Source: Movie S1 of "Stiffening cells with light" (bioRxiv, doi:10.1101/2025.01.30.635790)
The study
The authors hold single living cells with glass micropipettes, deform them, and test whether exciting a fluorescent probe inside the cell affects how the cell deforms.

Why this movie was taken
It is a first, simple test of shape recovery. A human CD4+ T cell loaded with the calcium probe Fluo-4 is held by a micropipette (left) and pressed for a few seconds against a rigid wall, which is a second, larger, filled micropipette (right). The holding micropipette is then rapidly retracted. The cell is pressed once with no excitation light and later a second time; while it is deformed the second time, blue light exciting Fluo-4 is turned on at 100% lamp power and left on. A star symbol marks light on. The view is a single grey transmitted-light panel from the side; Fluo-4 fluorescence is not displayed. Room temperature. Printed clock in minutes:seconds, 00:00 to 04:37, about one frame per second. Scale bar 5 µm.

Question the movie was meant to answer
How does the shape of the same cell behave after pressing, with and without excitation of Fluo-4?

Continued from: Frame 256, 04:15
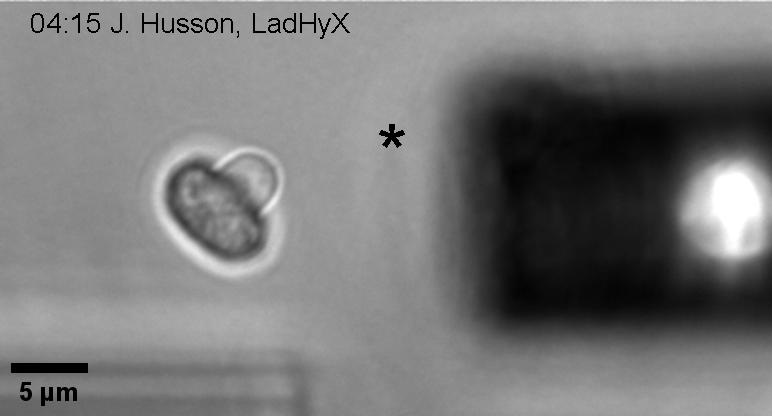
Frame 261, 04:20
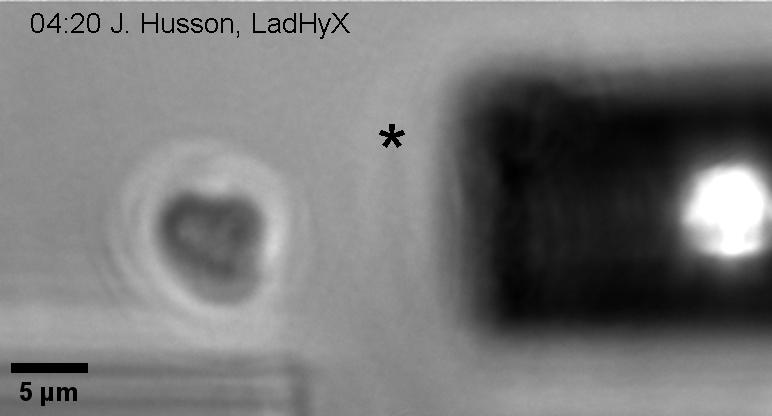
The T cell probably tilts as it drifts, with Fluo-4 excitation continuing, and nothing here shows it rounding up. It moves about 2.5 µm toward the holding pipette. At 04:16 the flattened body, clear dome and flanking notches are still distinct. By 04:17, while still fairly sharp, the dome starts to overlap the body, as expected if the cell turns out of the viewing plane.

From 04:18 the cell blurs, so the darkening dome and the heart-shaped outline at 04:20 cannot be read as swelling, refilling with organelles or retraction. The silhouette of body plus tongue still spans roughly 8 by 6.5 µm, close to its earlier extent, and a shallow cleft persists between them, where recovery should have produced a smooth sphere.

At 140 seconds after release, this remains compatible with a solid-like, probably crosslinked interior and body cortex, but adds little new evidence. Whether the dome is a compliant bleb remains unresolved.

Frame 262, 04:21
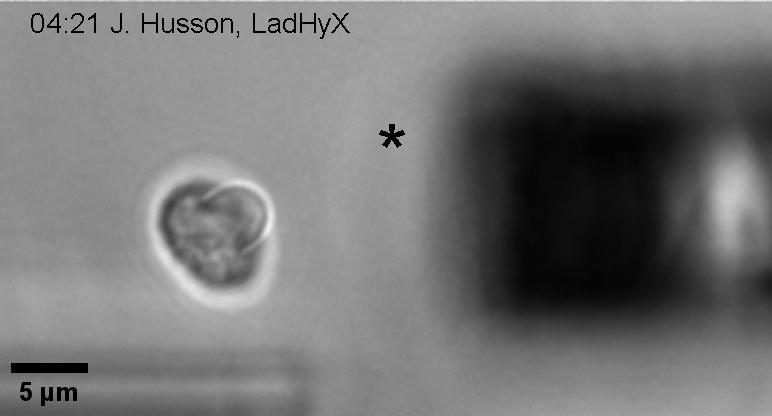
The T cell still has its separate body and tongue 141 seconds after leaving the wall. With excitation continuing, refocusing shows that it has tilted, not rounded up. The granular body remains about 7.5 µm along its long axis, but its thickness can no longer be measured because the flattened disc is probably turned partly toward the viewer.

The tongue is seen obliquely as a smooth dome about 4 µm across, with its sharp edge crossing over the body. This supports the tilt suggested earlier and explains the heart-shaped outline at 04:20 as overlap plus blur. The mottling within the dome is most simply the body seen through clear cytoplasm, though some entry of organelles cannot be excluded.

The dome's continuous edge argues against gross rupture. Its rounded form still fits a compliant bleb, while the crease where it meets the body shows that the cell has not merged into a tensed sphere, as expected if the interior and body cortex are crosslinked.

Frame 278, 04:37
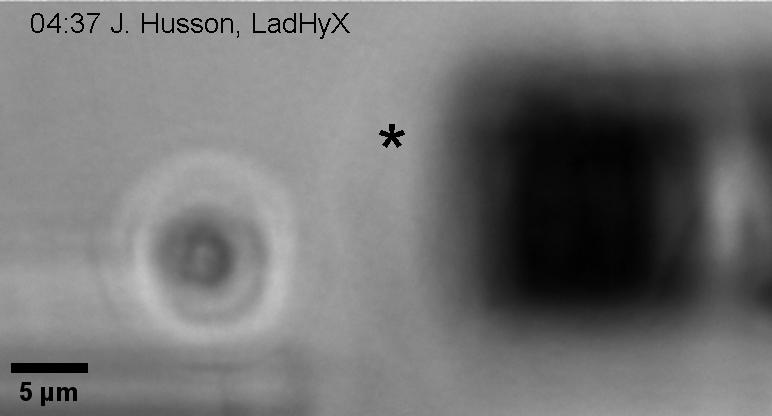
The T cell turns its tongue toward the viewing axis, so its rounder silhouette at the end is not evidence of recovery. With excitation still on, the tongue's rim moves progressively inward from the body's edge after 04:21. By 04:29 it forms a closed ring about 4 µm across inside a body outline of roughly 7 by 7.5 µm, as expected for a flattened disc seen nearly face-on with its tongue end-on. The ring is still distinct at 04:32, 152 seconds after release, so the tongue has not merged into the body. The last frames are too defocused to measure shape. Sinking with the denser, nucleus-filled body below its organelle-poor tongue could drive this turn, but which end is up is unknown.

Overall, this cell regained about 70% of its lost length within 18 seconds in the dark and was nearly round by 35 seconds, but kept its body flattened under Fluo-4 excitation for as long as its thickness could be seen. Photochemical crosslinking remains the likeliest cause. Proving the dye's role would require light without Fluo-4, a matched dark second press and more cells.

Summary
A T cell resists deformation with a contractile cortex around a viscous, nucleus-filled interior; cortical tension and stored elastic energy normally restore its shape. In the dark, this cell was pressed from about 00:08 and released at 00:26. Its free part lengthened from just over 4 to about 5.6 µm with a relaxation time of about 15 seconds (70% by 18 seconds, 90% by 35), then stayed steady through 01:21. Pressed again from about 01:24, it was briefly lifted off at 01:33, re-pressed by 01:37 and illuminated from 01:43.

After release at 02:00 under continuing excitation, the body stayed about 3.5 µm long and 7.5 µm wide through 02:48. Levered out of the pipette between about 03:02 and 03:10, put back by 03:33 and let go at 03:40, the cell drifted with its flattened body and tongue still distinct (03:56, 04:15). It had probably become solid-like, perhaps because excited Fluo-4 generated reactive oxygen species that crosslinked proteins. By 04:29 it had turned face-on, so its round final outline is not recovery.

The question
Without excitation, the cell nearly regained its round shape in tens of seconds (00:26–01:21). Excited while deformed, it kept its flattened body: 02:00, 02:35 and 02:48 show no measurable recovery, and 03:56 and 04:15 show the form persisting without glass support.

For this cell, the movie answers the descriptive question clearly: recovery in the dark, shape retention under excitation. It answers the causal question only partly. The illuminated press was second, interrupted and somewhat longer in its final hold, and there is no light-only control without Fluo-4. It therefore cannot separate the dye from blue light itself, or show whether crosslinking, heating or calcium is responsible.

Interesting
The arrest is fast. Light came on at 01:43, 17 seconds before release. In the dark the cell lengthened by about 0.4 µm in its first six seconds; under light it did not lengthen at all, so it was already set at or very soon after release. I am confident of the timing. Varying dose and hold, with oxygen scavengers, would test a photochemical threshold.

The set cell looks elastic, not rigid. Its tongue was bent and skewed at the pipette mouth (03:04–03:07), yet by 03:10 it was again a straight plug, and it kept its form after re-seating (03:33, 03:39). Pressing under light may thus have reset the rest shape. Confidence is moderate, because out-of-plane tilt could exaggerate the bending. A calibrated indentation of the set cell would test this. The tongue's width rose only from about 3.3 µm (03:24) to 3.8 µm (04:15), so swelling or membrane detachment is slight at most; focus and tilt could contribute.

The tongue stays clear and sharply separated from the granular body. It was already smooth at 00:00, before any press or light, so aspiration probably draws in organelle-poor cytoplasm and leaves the nucleus outside the bore, and arrest then preserved that arrangement. Confidence is moderate. Nuclear and mitochondrial labels, with photobleaching recovery, could test whether the interior is immobilised.

